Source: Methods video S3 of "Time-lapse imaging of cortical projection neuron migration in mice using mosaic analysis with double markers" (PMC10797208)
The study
A protocol for culturing and filming living 300 µm coronal slices of embryonic mouse brain in which MADM sparsely labels cells, then correcting drift and tracking cells.

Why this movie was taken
It is an example recording. If S3, it is MADM-11 tissue with Emx1-Cre at embryonic day 14 (E14); no mutation is mentioned. Green is GFP, red is tdTomato, yellow cells carry both. Single panel, confocal, 10x objective; the protocol's example settings are 7 z-planes 5 µm apart, one frame every 15 min. The printed clock runs from 00:00 to 21:45 h in the frames seen. Scale bar 50 µm. Curved black borders that appear late are probably from drift-correction software (Undrift), not tissue. No anatomical structure is labelled.

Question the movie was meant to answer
What do individual labelled cells do over time in the cultured slice, in position and shape, and do green, red and yellow cells look alike in this?

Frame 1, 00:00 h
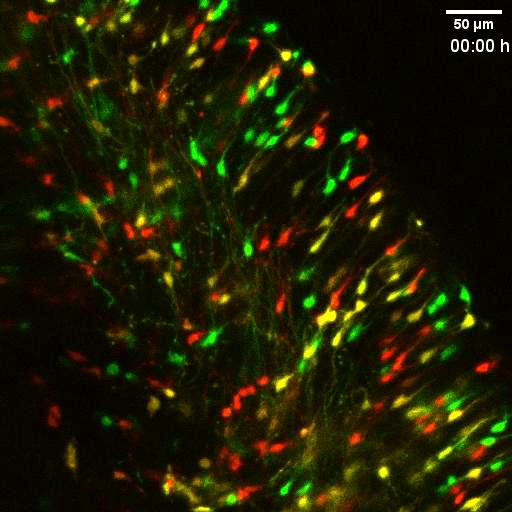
This is living embryonic mouse cortex, probably at E14. Emx1-Cre acts in dorsal progenitors, where MADM recombination between homologous chromosomes reconstitutes the markers in few cells. Recombination in G2 followed by one segregation pattern gives one GFP and one tdTomato daughter; the other pattern, or recombination in non-dividing cells, gives double-labelled cells. With no mutation mentioned, colour should report lineage history rather than genotype, so all three classes should behave alike.

In cortex generally, radial glia divide at the ventricle and span the wall with fibres. Their neuronal progeny pass through a multipolar stage, then become bipolar and climb these fibres toward the pia by extending a leading process and pulling the nucleus after it. The recording asks how individual cells move and reshape.

The tissue is already organised in zones. Near the free edge, crowded spindle- or teardrop-shaped somata lie roughly perpendicular to the border, many with a process pointing toward it. Deeper cells are sparser and more variably oriented, among thin fibres that are probably radial glial processes or axons. The outward-bulging edge is probably pia, with cortical plate beneath; a ventricular surface lined by progenitors remains possible. All three label classes intermingle and share these shapes. One frame cannot show who is migrating.

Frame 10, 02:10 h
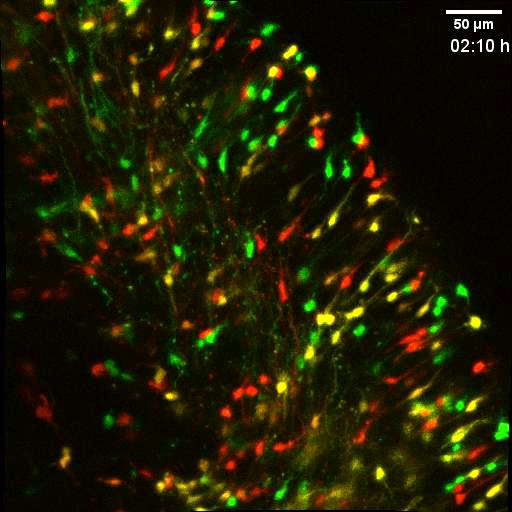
Neurons beneath the free edge are probably climbing radially, each at its own pace. A tdTomato cell advances about 33 µm in 2 h 10 min, roughly 15 µm/h, passing a double-labelled neighbour and nearly reaching the margin. A double-labelled cell deeper in the layer covers about 25 µm behind a long process aimed at the edge, and a GFP cell covers about 15 µm. Adjacent cells barely move, so this is not tissue drift. In radial locomotion generally, the leading process adheres to a glial fibre while microtubule motors and actomyosin bring the nucleus forward.

Cells already at the margin mostly hold position and remodel: one double-labelled cell puts out a process that bends along the edge, perhaps as its leading process branches on arrival. Deeper somata, including paired ones, mostly shift little.

Outward travel without visible division at the border favours the pia, though progenitor nuclei moving toward a ventricle are not excluded. All three label classes include movers and stationary cells.

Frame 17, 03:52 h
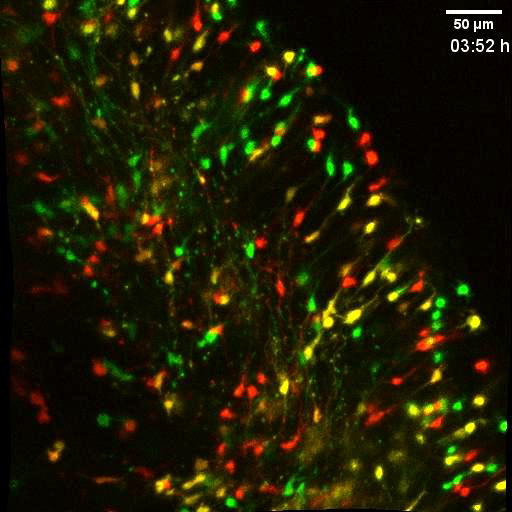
Neurons keep climbing outward, now visibly in jumps rather than at a steady glide. One double-labelled spindle in the outer layer holds still until about 02:39, covers some 17 µm toward the edge by 03:23, then pauses with a shorter, rounder soma. That fits saltatory nucleokinesis: the leading process extends first, then actomyosin and microtubule motors probably pull the nucleus into it. Another double-labelled cell and a tdTomato cell each advance about 16-18 µm while close neighbours stay put.

At the margin, a GFP cell leaves its tdTomato neighbour by moving its soma about 18 µm into a pre-existing process, mostly after 02:54. It travels along the edge rather than inward, so arrival there does not end motility. Deeper, a rounded GFP cell grows a process toward the edge, perhaps preparing to move, and two touching double-labelled cells separate as one stretches outward. That looks like independent migration rather than division.

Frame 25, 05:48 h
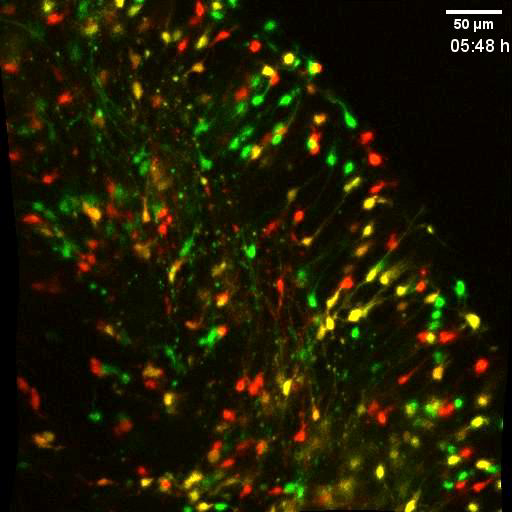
Neurons continue to climb by step and pause. One double-labelled cell stays put until about 04:06, then moves its soma some 20 µm outward, mostly by 04:50. It slows once it comes up against another double-labelled soma, while the GFP cell it left behind stays in place. That stop could be contact with a neighbour or simply the next rest phase. Nearer the edge, a double-labelled spindle advances about 18 µm, and a tdTomato cell slides outward past a double-labelled neighbour, opening up a tight cluster.

A thin process now links the advanced spindle's track with a deeper double-labelled soma. It may be the spindle's trailing process or the deeper cell's leading process.

Deeper, a rounded GFP cell becomes spindle-shaped and points outward, perhaps polarising for locomotion. At the margin, a column of GFP somata holds position, while another GFP cell thickens a curved process along the edge without moving its soma, so process remodelling and soma movement can be uncoupled.

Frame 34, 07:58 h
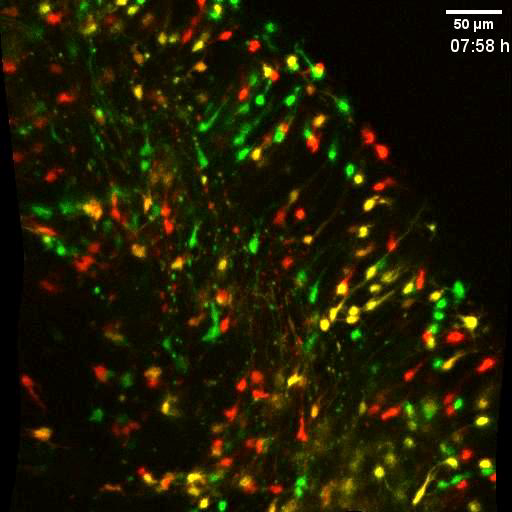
Neurons in the double-labelled cluster now set off separately. Closely packed somata that had read as a single mass resolve into three: one stretches outward from about 06:31, pulls clear by 07:15 and ends some 18 µm nearer the edge, while two stay behind. A file of double-labelled cells beside them advances about 8-13 µm along similar paths, perhaps sharing glial fibres. Closer to the margin, another double-labelled cell lengthens and passes its GFP neighbour, advancing about 17 µm mostly after 06:46.

Deeper cells polarise with little soma movement: a tdTomato cell lengthens its process, and a GFP cell beside a tdTomato cell extends a thick one, probably preparing for nucleokinesis.

At the margin, the GFP cell that had thickened its curved process now moves its soma about 13 µm into it, so that remodelling preceded translocation rather than replacing it. The thin linking process still joins the deeper soma, favouring that cell's leading process.

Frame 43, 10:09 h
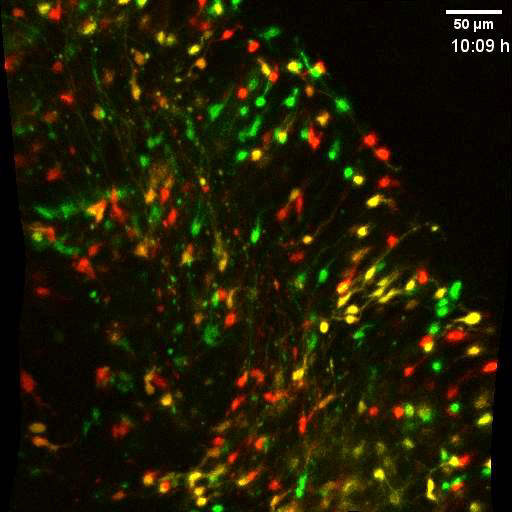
Neurons keep moving outward by soma translocation, and which cells move changes as others rest. In the outer layer, a GFP neuron shifts its soma about 18 µm into a long pre-existing process, ending shorter and thicker; another covers about 15 µm. Nearer the margin, a double-labelled spindle leaves its GFP neighbour over about 24 µm, fairly gradually, and rounds up. Two double-labelled cells in the dense cluster advance about 14-18 µm while three stay, so local crowding alone doesn't set who moves. A deeper double-labelled neuron shifts only about 4 µm by 08:42 and then mostly rests, so steps can be short as well as long.

Other cells mainly reshape: a rounded GFP cell sends out several short processes by 09:11, then favours one outward, probably selecting a leading process.

The deeper GFP cell with the thick process now resolves into two bodies. Its process parts from the base between about 08:27 and 08:56, and by 10:09 the parted material is a compact body some 30 µm further outward, beside a tdTomato soma, while the base has rounded and dimmed. The thick process may therefore have been a second, overlapping neuron leaving a stationary one, or a soma translocating and leaving a swollen rear; the overlap hides which.

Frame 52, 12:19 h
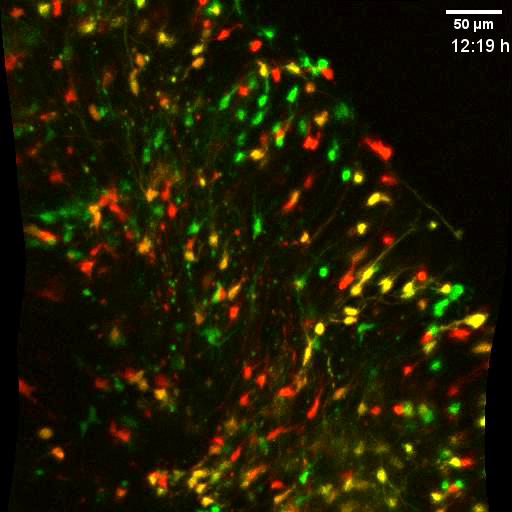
Neurons keep stepping outward, while one cell sends a neurite along the margin. This thin process, faintly double-labelled, lengthens by about 80 µm, roughly 37 µm/h, quite steadily and without visible branching. Its swollen tip is probably a growth cone. A faint continuation runs back along the margin past two tdTomato somata and a GFP soma toward a small double-labelled soma, its probable origin nearly 200 µm behind the tip. That soma stays in place, which favours an axon over the leading process of a moving cell, though overlap leaves the origin uncertain and a tangentially oriented cell such as a Cajal-Retzius neuron remains possible. Its course outside most labelled somata fits a marginal zone beneath the pia.

Deeper, a double-labelled neuron advances about 20 µm, mostly between 10:38 and 11:07, then pauses behind a stationary double-labelled soma. A tdTomato neuron pauses with a forked outline until about 11:36, then moves its soma outward along one arm by 12:05, as if choosing between leading branches.

In the dense cluster, one double-labelled cell moves about 16 µm outward while two somata just behind it stay put. Again, movement depends on each cell's own state, with no obvious difference between label classes.

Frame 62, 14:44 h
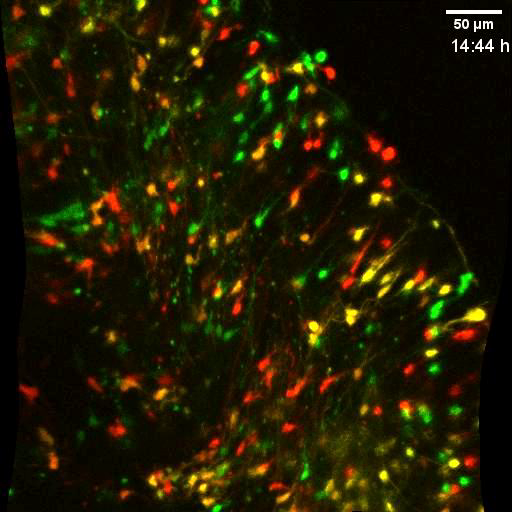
Neurons keep climbing, while the neurite along the margin shows that its growth is also intermittent. Its tip makes little net advance until about 13:03, then extends roughly 35-40 µm, bending with the tissue edge until it reaches a GFP soma there. Following the curve fits guidance by a surface such as the pial basement membrane; whether it contacts that cell or passes at another depth is unclear.

Deeper, a tdTomato neuron advances about 20 µm, with its main step between 13:03 and 13:32. A double-labelled neighbour covers a similar distance more gradually, stretching and then rounding up, as if its rear catches up. Another double-labelled spindle stops once its soma abuts a stationary one, again contact or rest. A tdTomato neuron in the outer layer instead shows a prominent long leading process with hardly any soma movement.

At the margin, an elongated tdTomato mass resolves into two rounded somata. Two separate somata were already there at 10:09, so these are two cells that came into contact and part again, not the daughters of a division.

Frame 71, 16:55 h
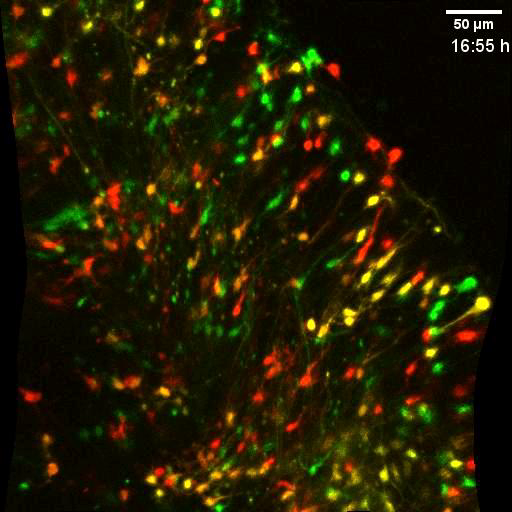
Neurons keep moving outward, and the tdTomato neuron that had shown a long leading process without soma movement now follows it. Its soma holds still until about 15:28 while the process reaches further toward the margin; it then advances in two steps, about 14 µm by 15:57 and another 15 µm between 16:11 and 16:55, with a rest between. This order fits the process gaining a hold before motors and actomyosin draw the nucleus forward.

Beside it, a double-labelled mass separates into two somata by 15:57: one advances about 18 µm while the other stays. A GFP neuron farther along the layer covers about 22 µm, so all three label classes again include movers. At the margin, a double-labelled cell shifts its soma about 12 µm outward, leaving its inward process thinner and stretched.

The marginal neurite, having reached the GFP soma, appears to withdraw some 30 µm, mostly after 15:57. That argues against stable contact and suggests exploration followed by retraction, although the thin tip may have left focus.

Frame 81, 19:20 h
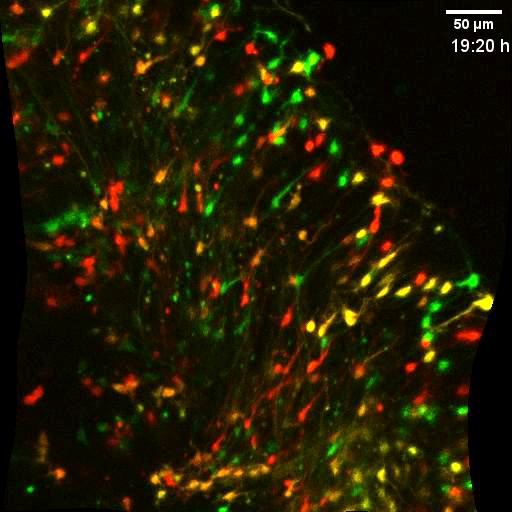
Neurons keep feeding outward, and a loose group of deeper tdTomato cells now takes on migrating form. Several show a compact soma behind a long process aimed at the edge, and the foremost, probably one that left the deeper cluster, gains about 40 µm. Another tdTomato cell stays irregular until about 18:36, then becomes a slender cone with one outward process by 19:20, consistent with a multipolar-to-bipolar transition.

Nearer the edge, the tdTomato neuron that moved last time advances another 27 µm, its largest step between about 18:36 and 19:05, and its leading process shortens as the soma comes up beneath a double-labelled cell. That is how migration ends in terminal translocation, though arrest isn't yet shown. A GFP neuron meanwhile lengthens its leading process with little soma movement.

At the margin, the double-labelled neurite withdraws by roughly another 30 µm and ends in an irregular, beaded tip, so retraction continues well past the first step. A GFP soma there now carries a thin GFP-only process that reaches roughly 55 µm along the edge toward the withdrawn tip, so another cell uses this tangential path. The label classes still behave alike.

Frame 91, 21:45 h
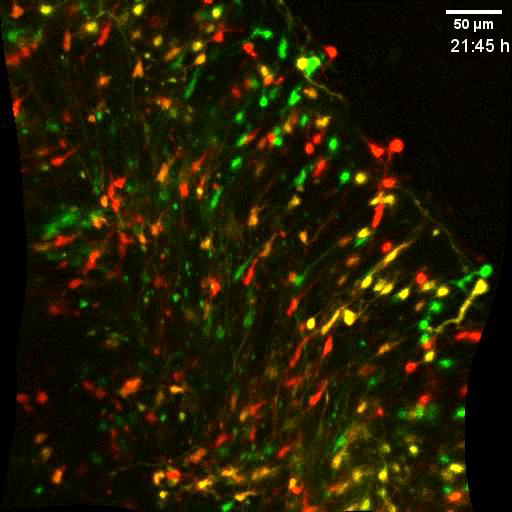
Neurons keep advancing, and tangential growth along the margin resumes. The GFP neuron that had lengthened its leading process now brings its soma about 28 µm outward, mostly by 20:32, shortening as it settles. A deeper double-labelled neuron keeps its soma still behind a long outward process until about 20:32, then steps some 25-30 µm along it. Both again put process extension before nucleokinesis. Several deeper tdTomato neurons gain about 19-24 µm. The tdTomato neuron beneath the double-labelled cell rests until about 20:32 and then adds about 10 µm, so it has slowed but not stopped.

The withdrawn marginal neurite regrows some 65 µm back to the GFP soma along nearly the same curve, about 48 µm of it after 20:32 at roughly 40 µm/h, close to its first growth rate. Its retraction was therefore temporary, favouring repeated exploration. The GFP soma's own thin process lay along this edge until about 21:15, so the neurite may follow that process as well as the surface. A second thin neurite appears to extend along another stretch of margin past a GFP/double-labelled cluster.

That GFP soma moves about 15 µm outward, leaving a branched inward process. Beside it, a double-labelled cell shifts similarly along the edge and its inward process thickens and kinks. Projection neurons form the apical dendrite from the leading process (PMC10455361), so this is more likely a trailing process, or local tissue deformation. No behaviour is confined to one label class.

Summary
In embryonic cortex, neurons generally climb radial glial fibres toward the pia, and the pattern here fits that. At 00:00 h, spindle-shaped somata with outward processes are packed beneath the probable pial edge, and sparser, irregular cells lie deeper. From then to 21:45, individual neurons advance in steps of roughly 15-30 µm separated by rests, while close neighbours stay put. Rest is the commoner state: in about four-fifths of one-hour windows, tracked outer-layer somata shift less than 3 µm radially, and large shifts are almost all outward. A leading process often extends before the soma follows, as in a tdTomato neuron whose soma waits until 15:28 and then advances about 30 µm by 16:55, probably because motors and actomyosin draw the nucleus forward. Outer-layer somata shorten early, from a median length-to-width ratio near 1.9 to about 1.4 by 07:00-10:00, and stay mostly compact, consistent with settling, though culture could contribute. Deeper tdTomato neurons take on migrating form by 19:20. At the margin, a thin neurite extends (10:09-14:44), withdraws (15:57-19:20) and regrows (19:20-21:45). Glia, motors and progenitor divisions were not resolved.

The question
The movie answers partly. It clearly shows that single cells alternate between rest and outward soma movement, and that they polarise, stretch, shorten and remodel processes. The clearest intervals are 03:52-07:58 for step and pause, 14:44-16:55 for process before soma, and 16:55-21:45 for marginal remodelling. GFP, tdTomato and double-labelled cells all include movers, resting cells and remodelling cells. Among roughly 45-65 tracked outer-layer cells per class, outward shifts above 8 µm in an hour occupy about 2-5% of windows in each, with overlapping uncertainty, as expected if no mutation is present. Equality is not shown: tdTomato cells had a slightly higher mean outward shift, fast steps were partly lost from the tracks, depth and starting stage differ, and overlap can mimic double labelling. Tracking every cell by hand, matched for depth, would be needed to compare speeds and pauses.

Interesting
First, the marginal neurite withdrew some 60 µm and regrew along nearly the same curve (15:57-21:45), suggesting repeated exploration. It probably comes from a stationary double-labelled soma, and during the withdrawal a GFP neighbour laid its own process along the same edge, so regrowth could follow a cell as well as a surface. I am moderately confident; focus changes could contribute. Deeper z-stacks, reelin or calretinin staining, and laminin staining would test cell identity and substrate.

Second, a double-labelled marginal cell shifted outward with a thin, stretched inward process (16:55), which was thick and kinked by 21:45. tdTomato somata nearby also bulge at the edge. This could be trailing-process remodelling, tissue deformation, or cells pushing through a weakened pial basement membrane in culture. My confidence in any one cause is low. Staining for laminin, MAP2 and an axonal marker after filming, with a tissue reference marker, would separate them.

Third, several neighbouring deeper tdTomato neurons became migratory late (16:55-21:45), perhaps as clonal relatives or a cohort born together. Confidence is low, since chance clustering is possible. Sparse inducible MADM clones and EdU birthdating would test this.

